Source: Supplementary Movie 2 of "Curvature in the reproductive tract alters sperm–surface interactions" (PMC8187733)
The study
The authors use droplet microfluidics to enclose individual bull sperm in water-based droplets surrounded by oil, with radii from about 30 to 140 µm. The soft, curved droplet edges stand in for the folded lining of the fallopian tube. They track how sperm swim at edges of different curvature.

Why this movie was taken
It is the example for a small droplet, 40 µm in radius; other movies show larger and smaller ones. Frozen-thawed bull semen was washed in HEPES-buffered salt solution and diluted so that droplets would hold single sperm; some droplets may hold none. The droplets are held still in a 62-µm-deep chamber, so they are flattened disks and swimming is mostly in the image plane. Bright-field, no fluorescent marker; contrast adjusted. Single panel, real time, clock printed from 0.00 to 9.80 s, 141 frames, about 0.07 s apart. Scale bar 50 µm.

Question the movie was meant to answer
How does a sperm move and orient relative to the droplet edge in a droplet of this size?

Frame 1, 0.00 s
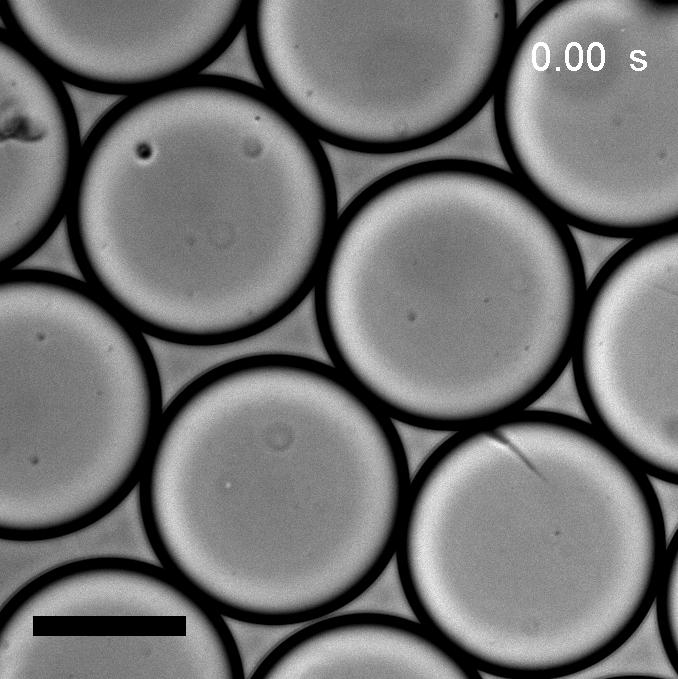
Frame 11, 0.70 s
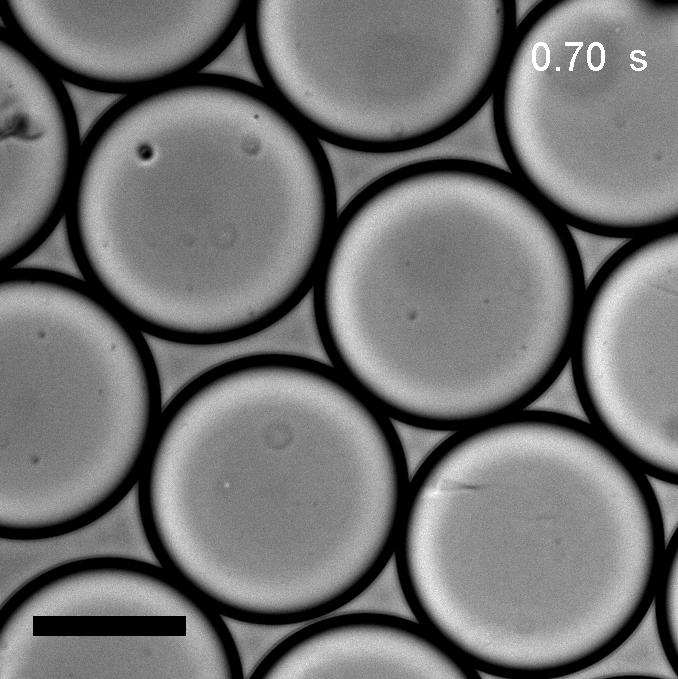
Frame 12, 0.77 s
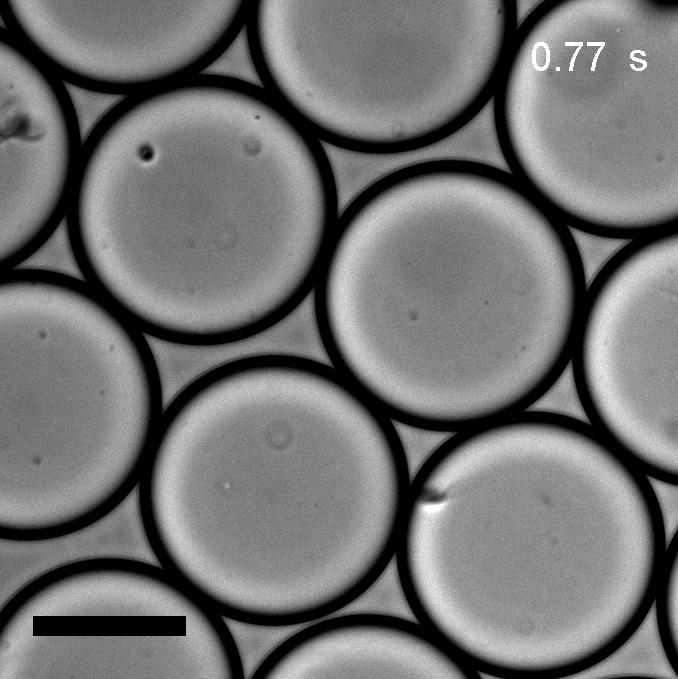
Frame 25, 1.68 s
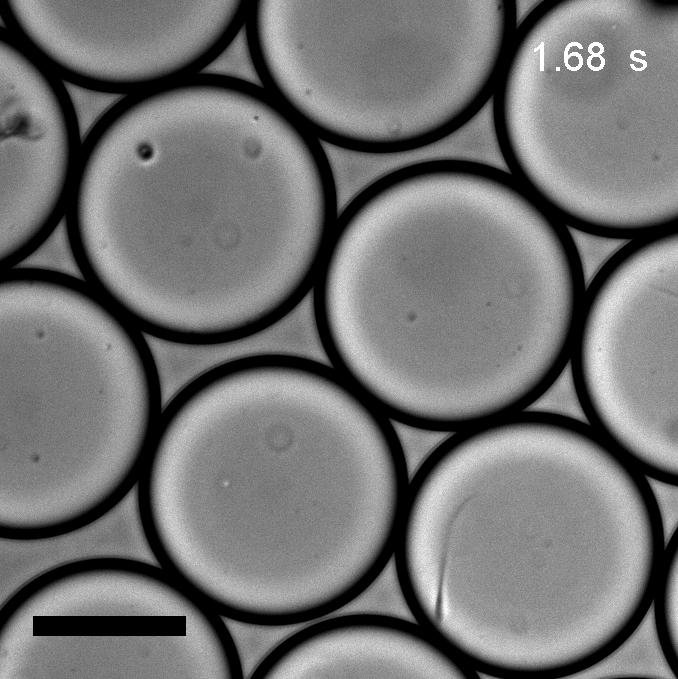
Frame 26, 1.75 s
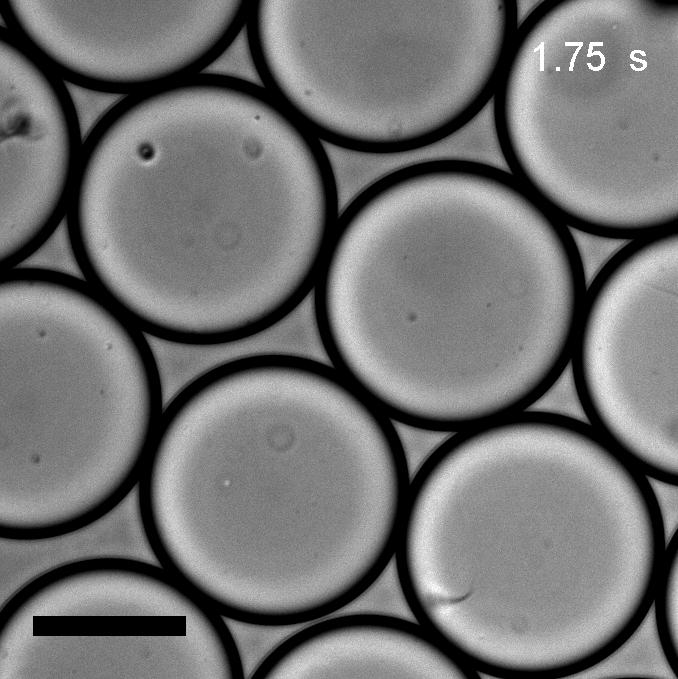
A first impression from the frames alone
Passive particles in the sperm's droplet appear to drift clockwise while the sperm goes counterclockwise. Seen by eye in the contact sheets: the faint outer particle starts almost exactly opposite the top of the droplet, about 27 µm from its centre. It has moved about 10° clockwise by 3.43 s, about 35° by 5.88 s and about 50° by 9.52 s, roughly 20-25 µm of arc, with a partial set-back at 9.80 s when the sperm is close to it. The inner particles also seem to circulate clockwise, but at least two are present and could be swapped. Particles in the neighbouring sperm-free droplet move only a few µm over the movie. Known from other work: in dense bacterial droplets, cells at the edge can swim against the core flow that their own thrust drives. Inference: fluid pushed backward by the interior-pointing tail sets up a slow counter-circulation of the order of 2-3 µm/s, so the sperm may stir its compartment and swim partly against its own return flow. The notes treat the droplet fluid as passive. Direct tail sweeps or slow drift at another depth could look similar.

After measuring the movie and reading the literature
A trapped sperm stirs its whole droplet
In the one small droplet that could be tested, a bull sperm pushing its head along the wall moves the fluid inside: a speck near the edge drifts slowly the opposite way round, while one blurred speck near the middle keeps moving toward the travelling head, so the fluid is stirred rather than simply spun backwards.

The deciding test cannot be run: no sperm in these movies completes clockwise laps, so whether the drift reverses with the sperm is unknown. There is one 40 µm droplet with a circling sperm, and four specks could be followed in it.

Within that droplet the fluid is not passive. After subtracting the droplet's own position, the outer speck moves 56° clockwise, about 24 µm, in 8.7 s, while the sperm turns 555° counterclockwise. Two trackers agree in all 141 frames. Three neighbouring droplets, with no moving sperm seen, show tangential speeds mostly below 0.4 and at most 0.84 µm/s per bin; one has weak clockwise motion near its core. The first reader's eye measurement of the outer speck was good.

The picture of a steady counter-circulation is too simple. The outer speck moves about 3 µm/s clockwise when the head is far away or has not yet arrived, then stalls once it has passed and the tail is close. Two dark inner dots work their way clockwise, but they overlap near frame 57 and may be exchanged. A fainter, blurred ring near the centre does the opposite: it keeps moving toward the head, its heading turning 528° counterclockwise as the head turns 540°, recovered by template runs over two long stretches. The other specks are not locked to the head, and an automated stack is negative near the edge but mixed between time windows and positive near the core.

Supplementary Movie 3 shows the likely source. Its sperm stays nearly in place; specks stream from the head along the tail and return along both edges as two opposite vortices. In Movie 2 the same pump would be carried round the wall, with its backward-slanted tail pushing edge fluid backward on average. The jet is seen in one droplet; the wall-braced mechanism and return at another depth are inference. A blurred ring in Movie 3 first moves toward the head and later away, so depth is not settled.

In two larger droplets the opposite edge drift is weak, about -0.18 µm/s, and in a short clip of one of them it is not detected. That method underestimates motion. Slowing of the sperm by its own flow is untested.

The paper does not mention this in the text searched, Figs 1, 3 and 5, or the supplement text; Figs 2, 4 and 6 were not opened. The nearest opened work is on squeezed algae that become net pumps with paired vortices (PMC8758135). A travelling version made by one sperm in a closed droplet was not found, in a limited open-access search.

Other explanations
(1) Direct tail sweeps: the tail crosses P1, but P1 drifts CW fastest when the head is far or not yet past and stalls around the passage. Contributes to the set-back; about 10% as main cause.
(2) Droplet drift or oil-driven rotation: centre subtracted; 3 neighbours lack rotation of this size, though one has weak CW motion near its core. About 5%.
(3) Identity swap: real for the two dots near frame 57, both segments CW; excluded for P1 (141/141).
(4) Brownian motion: controls move less and without consistent sign. About 1%.
(5) Uniform counter-rotation of all fluid (the first reader's picture): against it are ring P2 and P1's phase dependence. About 10% as whole account.
(6) Depth differences explain why specks disagree: plausible, about 50%, unmeasured. In Movie 3 a ring near the axis moves toward the head for about 55 frames, but then turns and moves away with the stream, so focus alone does not fix direction.

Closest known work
NEAREST OPENED: PMC8758135 (passages read): Chlamydomonas squeezed between plates; contact friction turns the swimmer into a net force with two-lobed vortices and enhanced mixing. Same: wall contact leaves unbalanced thrust, recirculation, mixing. Left as new: one sperm, closed droplet, a pump that travels round the wall, backward edge drift with a core speck following the head.
PMC12541401 (searched passages): nothing matching.
Abstract only: PMC6841940, many magnetotactic bacteria rotating fluid in water-in-oil droplets, collective and field-driven; PMC5095218, dense semen rotating in a ring, collective; PMC9683786, single algae in droplets, cell tracking; PMC13333194, one Chlamydomonas inside a liposome, internal propulsion and membrane flow.
From memory only, not found in search: dense bacterial drops with edge cells moving against core flow (Wioland, Lushi and co-workers); a lead, not a test.

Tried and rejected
Automatic blob linking in the sperm droplet gave 3 usable tracks, one weakly CCW (+0.60 µm/s, frames 120-139, in P1's set-back), so its co-rotating map was discarded. Sector phase-correlation finds CW motion in the sperm droplet but gives -0.6 µm/s against -2.7 tracked, so values in Movies 4-6 are probably underestimates. Whole-band angular correlation was unhelpful, with fixed objects present. Sheared stack at r 10-18 µm peaks at +17°/s, contaminated or dominated by the ring. First flow run failed on a scale-bar line, repeated. Rejected: that all inner particles circulate CW. A template run for an inner dot jumped to the ring near frame 57.

